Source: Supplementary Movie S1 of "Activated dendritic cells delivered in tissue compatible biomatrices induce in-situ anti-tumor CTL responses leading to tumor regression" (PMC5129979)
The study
The authors load activated mouse bone-marrow-derived dendritic cells (antigen-presenting cells) into a biocompatible fibrin gel, the "biomatrix" or scaffold, implant it in tumour-bearing mice, and test what it does to tumours and to host immune cells.

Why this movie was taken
To watch the two cell types together inside the gel. According to the methods, dendritic cells were labelled with Q Dots (red) and lymphocytes with the dye CFSE (green); both were incorporated into the biomatrix, which was fixed in place with agarose and covered with medium. The lymphocytes are described as coming from the host; the co-culture used splenocytes from tumour-bearing mice. Live fluorescence imaging, 20×, single panel. The methods give one image every 5 min for 24 h; which part this 42-frame clip covers is not stated. No clock or scale bar is visible.

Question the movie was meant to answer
How do dendritic cells and lymphocytes behave, in shape, position and relation to each other, inside the gel over time?

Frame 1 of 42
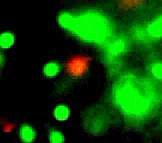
Two partners of an immune response share a fibrin mesh here: activated dendritic cells, which display antigen on MHC with costimulatory molecules, and splenic lymphocytes from a tumour-bearing host. Elsewhere, T cells crawl through such matrices by actin-driven shape change and scan the cells they meet (PMC2276041). Recognition of the right peptide–MHC slows them into lasting contacts, and dendritic cells sweep their surroundings with mobile processes. The movie asks whether cells in this gel still move, reach each other and stay together.

At the start, the central Qdot-labelled dendritic cell stands apart from the lymphocyte clumps, compact and roundish, with a short pointed extension towards them. Dendritic cells take Qdots into vesicles (PMC2538605), so thin dendrites may go unseen. It is probably not alone: CFSE overlaps much of its Qdot signal and a faint CFSE-labelled strip runs out from under it, as if a lymphocyte lay above or below, though one frame cannot prove touch. A brighter round lymphocyte beside it is still separated by a narrow dark gap. Most single lymphocytes are round or slightly oval, as expected of cells that are not crawling. Others form large clumps, where saturated and out-of-focus CFSE hides individual borders. Whether these are activation clusters or simply cells packed together at loading is unknown. A blurred Qdot signal beside the clumps at the field's edge is probably a second dendritic cell, and a smaller Qdot-positive body near the outlying lymphocytes could be part of another or debris.

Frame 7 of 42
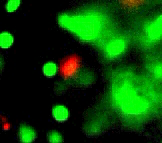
The dendritic cell is actively remodelling and has edged towards the single lymphocyte beside it. It draws in its pointed extension and becomes an oval. Its body shifts by roughly a third of its width, mostly by frame 4, beyond the slight common drift of the stationary lymphocytes. Actin-driven protrusion and retraction probably underlie this. The gap to the lymphocyte is now very narrow, but the lymphocyte stays round and does not flatten against it, so a stable synapse is not shown.

A dim CFSE-labelled cell shows on the dendritic cell's other side at frame 4, slips back and shows again at frame 7, while the CFSE overlap within the Qdot signal falls by about a third. Probably the lymphocyte above or below the dendritic cell is sliding out from it, although a change in focal depth could contribute.

An elongated lymphocyte pushes into the field between frames 4 and 5 and creeps further by frame 7, when most of a cell diameter is in view, as a crawling cell would. The round lymphocytes barely move, so motility varies between cells in this gel.

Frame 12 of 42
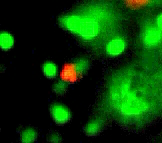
The dendritic cell keeps changing shape while a lymphocyte probably crawls around or across it. The dim CFSE-labelled neighbour lies against its far side, brightens at frame 8, then vanishes from there at frame 9 as CFSE overlap spreads through the Qdot signal. From frame 10, a CFSE-labelled cell emerges at the adjacent flank and stays pressed there, elongated, through frame 12. One lymphocyte scanning the dendritic cell's surface fits this order, though two different cells could have swapped places. Focus shifts at frame 10, blurring some lymphocytes and sharpening others, but the disappearance came earlier.

The dendritic cell itself becomes compact and blocky and slides about a third of its width, onto a faint, stationary lymphocyte that now abuts it. The brighter round lymphocyte beside it still shows a narrow gap, so proximity alone has not produced visible adhesion there.

The elongated lymphocyte does not cross the field: it draws back from frame 8 and by frame 10 has left through the edge it came in by. Probably it reverses direction, as crawling T cells often do, without having met the dendritic cell. The small Qdot-positive body also exits, while nearby lymphocytes stay, which slightly favours a motile cell over debris.

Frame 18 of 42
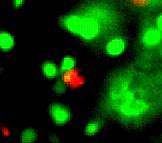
A motile lymphocyte detaches from the dendritic cell, then crawls round it and touches it again from another side, which is how a scanning T cell behaves, though CFSE does not identify the subset. The lymphocyte overlaps the flank until frame 14, then at frame 15 sharpens and brightens with a dark gap between them. CFSE is not replenished and most other cells keep their brightness, so it probably climbed or sank into focus. At frame 17 it extends a long, bulb-tipped process past the dendritic cell; by frame 18 its body lies where that tip was. This suggests amoeboid crawling, with the soft cell following its leading protrusion, perhaps through a fibrin pore.

CFSE overlap reappears beside the new contact, from touching or stacked cells. This supports repeated scanning by this lymphocyte rather than one stable synapse. The faint stationary lymphocyte, by contrast, stays against the dendritic cell throughout. The dendritic cell meanwhile becomes lobed and moves away from its brighter round neighbour, which stays put, so that closeness did not hold them together.

A small Qdot-positive body re-enters near the outlying lymphocytes. An elongated lymphocyte pushes in at frames 15–16 at the very edge where one withdrew before, then pulls back again; it is probably the same cell probing to and fro.

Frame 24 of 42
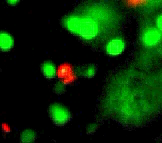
The scanning lymphocyte probably crosses the dendritic cell again, which supports serial touching over one fixed synapse. Its bright body leaves the near side at frame 19 just as CFSE overlap spreads through the Qdot signal and a dim edge appears opposite. It then emerges on that far side, and by frame 22 is stretched outward with a bright tip. One cell passing over or under fits this order, though an exchange of two cells remains possible. From frame 22 the tip hardly advances, while a faint band still reaches toward the dendritic cell. This could be a trailing uropod that is still adherent, or cell body lying out of focus.

The dendritic cell slides back against its round neighbour, extends a lobe toward the emerging lymphocyte, and shortens it by frame 24. The neighbour stays still, so the renewed closeness comes from dendritic-cell movement. A small spot inside the dendritic cell is far more CFSE-positive than the Qdot signal around it. It could be lymphocyte material above, below or within the cell, or leakage of signal from a dense Qdot cluster, so it does not establish uptake.

Away from them, a bright lymphocyte beside the large clump loses most of its CFSE signal between frames 23 and 24, and the clump drops by more than a quarter in the same step. The other lymphocytes do not change, so general defocus or bleaching fits poorly. Lysis with loss of labelled protein, or a connected group dropping away together, could explain it; the dendritic cell was not touching them.

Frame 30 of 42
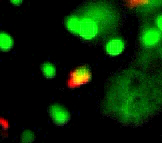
The scanning lymphocyte stays tethered to the dendritic cell rather than leaving, so their relationship now looks more like prolonged, mobile contact than a series of brief touches. Through frames 25–28 its free end swings, pulls in, re-extends and shortens while its base keeps meeting the Qdot signal. This favours an adherent uropod for the faint band seen earlier, probably held by integrins such as LFA-1 on ICAM-1.

The dendritic cell stretches beneath that contact and moves most of a body width away from its round neighbour, which stays behind.

At frame 29 a bright lymphocyte lies flattened along the dendritic cell's opposite side, the broadest contact so far, and by frame 30 CFSE covers much of the Qdot signal. The tethered cell may have crossed over, but the dim lymphocyte on that side fades just beforehand and could instead have come into focus. The contact shifts within one frame, so no fixed synapse is shown, and the overlap fits stacked cells without proving engulfment.

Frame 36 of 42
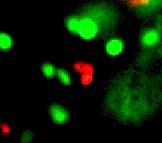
The lymphocyte slides off the dendritic cell and keeps contact mainly through a narrow junction before letting go, so their association is prolonged but reversible. It emerges on the side facing the stationary neighbour at frame 31, overlaps the upper flank dimly at frame 32, then rounds up and brightens there through frame 35. At frame 36 it is elongated, clearly separated from the dendritic cell and almost touching that neighbour. A quick release of integrin adhesion followed by crawling would fit.

The dendritic cell contributes to the contact: a faint process reaches toward the lymphocyte at frames 34–35, and by frame 36 a strongly Qdot-positive lobe hooks toward the spot it has just left. Probably actin pushes out a thin process first, and Qdot-bearing endosomes then move in, though focus could also brighten it.

With the Qdot signal now nearly free of CFSE, frame 30's overlap was most likely stacking, not engulfment. The other round lymphocytes remain still, so crowding alone does not explain these movements.

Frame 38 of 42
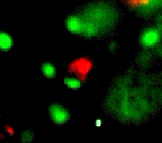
The lymphocyte reverses and returns to the dendritic cell, so its release at frame 36 was a pause between contacts. It rounds up away from the stationary neighbour at frame 37, then re-elongates by frame 38 with one end almost touching the dendritic cell's tapered process. Rounding before re-extension is what a crawling T cell does when it repolarises, probably by building actin at a new front. Chemokine or renewed touch could guide it, but neither is shown. The dendritic cell meanwhile fills in its hook and becomes broad and triangular, and its centre shifts by about a third of its width, so both partners are moving.

Two bright lymphocytes, one single and one in the nearby clump, shrink at frame 37, the single one losing nearly a third of its bright area, and almost vanish by frame 38. Other cells keep their brightness and sharpness, so general defocus or bleaching fits poorly. The light around the single cell falls instead of spreading as it shrinks, which also argues against slow drift out of focus. Lysis with leakage of CFSE-labelled protein is therefore the better reading, especially as the single cell leaves a small faint remnant. Two losses in one step suggest a shared cause, as with the lymphocyte lost beside the large clump at frame 24, and sudden displacement remains possible. Neither visibly touched the dendritic cell, so contact killing is not supported.

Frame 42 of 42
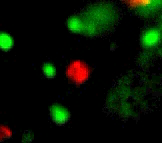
The lymphocyte resumes scanning and probably passes over or under the dendritic cell again. By frame 39 it is gone from the near side, and a thin, stretched CFSE-labelled cell lies along the opposite flank, its tail trailing free. Mottled CFSE overlap fills the Qdot signal at frame 40, then a narrow crescent hugs another side at frame 41. One cell squeezing around its partner fits this order: it would have covered about one and a half cell diameters between frames, which at 5 min per frame is slow for a T cell in a matrix (PMC2276041).

At frame 42 no CFSE remains on or beside the dendritic cell, so the lymphocyte probably left the focal plane, though sudden loss of dye, as in other cells here, is possible. Engulfment should have left CFSE inside, though strong Qdot signal could hide a dim remainder. The dendritic cell meanwhile retracts its lobes, rounds up and edges toward its still-motionless neighbour.

The two lymphocytes lost at frame 38 do not return and the faint remnant fades, slightly favouring death over brief defocus. The large clump loses more than half of its remaining CFSE at frames 40–41 while most single cells hold steady, so loss continues in cells the dendritic cell is not touching. Overall, the gel permits prolonged, mobile and reversible contact between at least one lymphocyte and this dendritic cell; antigen recognition is not shown.

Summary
The fibrin gel holds dendritic cells and lymphocytes close together while leaving some free to crawl. If every 5-minute image is included, the clip covers about 3.4 hours, but its real span is unknown, so I time events by frame.

The central dendritic cell keeps remodelling, probably through actin. It goes from roundish (frame 1) to blocky (12), two-lobed (22–24), hooked (36) and round again (42), wandering by about one body width but ending within a third of a width of its start. CFSE-labelled lymphocyte material, probably mainly one cell, overlaps it from the start and repeatedly circles, covers and leaves it. Contact looks brief around frames 15–18, tethered at about 22–28 and broad at 29–30. The lymphocyte separates at 36, nearly returns at 38, overlaps again around 40 and is gone by 42. Integrin adhesion alternating with amoeboid crawling would explain this.

Most other lymphocytes stay round or oval and still. Several lose their CFSE signal abruptly: one beside the large clump at frame 24, two at 37–38, and parts of the clump at 24 and 40–41. A slower dimming affects many cells, and stationary cells in the study's other two movies dim too, so bleaching probably contributes.

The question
The movie answers partly. Dendritic cells change shape and wander locally; the authors' caption for what is probably this movie calls them stationary with dendrites making contact, which fits the small net travel and the process reaching toward the lymphocyte at 34–36. Lymphocytes differ: most are stationary, while a few elongate and crawl, one of them pushing in and withdrawing at the field's edge. Contacts are repeated, sometimes prolonged, and reversible, shown best by frames 15–18, 22–30 and 36–41. A faint stationary lymphocyte also lies against the dendritic cell from about frame 9 until it fades near 28. The brighter round neighbour is nearly touched at 22–24 but neither stretches nor follows when the dendritic cell leaves.

The movie does not show antigen recognition, activation, proliferation or the cause of cell loss. Lymphocyte subset and antigen specificity are unlabelled, one focal plane cannot separate touching from stacking, and identity is uncertain through each overlap. Only one dendritic cell is fully followed, without an unloaded control, so directed attraction remains unproven.

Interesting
1. Bright lymphocytes vanish in single steps, one beside the large clump at 23–24 and two at 37–38, while others keep their brightness and sharpness. The single cell lost at 38 shrinks without its light spreading and leaves a faint remnant that fades by 42. This may be lysis, with moderate confidence; simultaneous losses could also mean a connected group moved away. None visibly touched the dendritic cell. Test with z-stacks, a viability dye and a caspase reporter.

2. The large lymphocyte clump becomes dim and mottled (frames 1, 24, 42), partly by slow decline, which fits bleaching, partly at the focus shift of frames 10–11, and partly in steps at 24 and 40–41, when most single cells hold steady. The later steps may be cells dying or sinking; low confidence. Dilution by division would need discrete halvings in individual cells. Test with volumetric tracking, death dye and end-point CFSE flow cytometry.

3. The CFSE overlap on the dendritic cell comes and goes, yet a small CFSE-positive spot recurs within it (15–26, weakly 34–37) and is absent at 42. It might be lymphocyte membrane taken by trogocytosis, then degraded; low confidence, as stacked cells or bleed-through from a dense, saturated Qdot cluster could mimic this. Test with separate channels, single-label controls, a lymphocyte membrane dye and confocal sections, with and without actin inhibition.

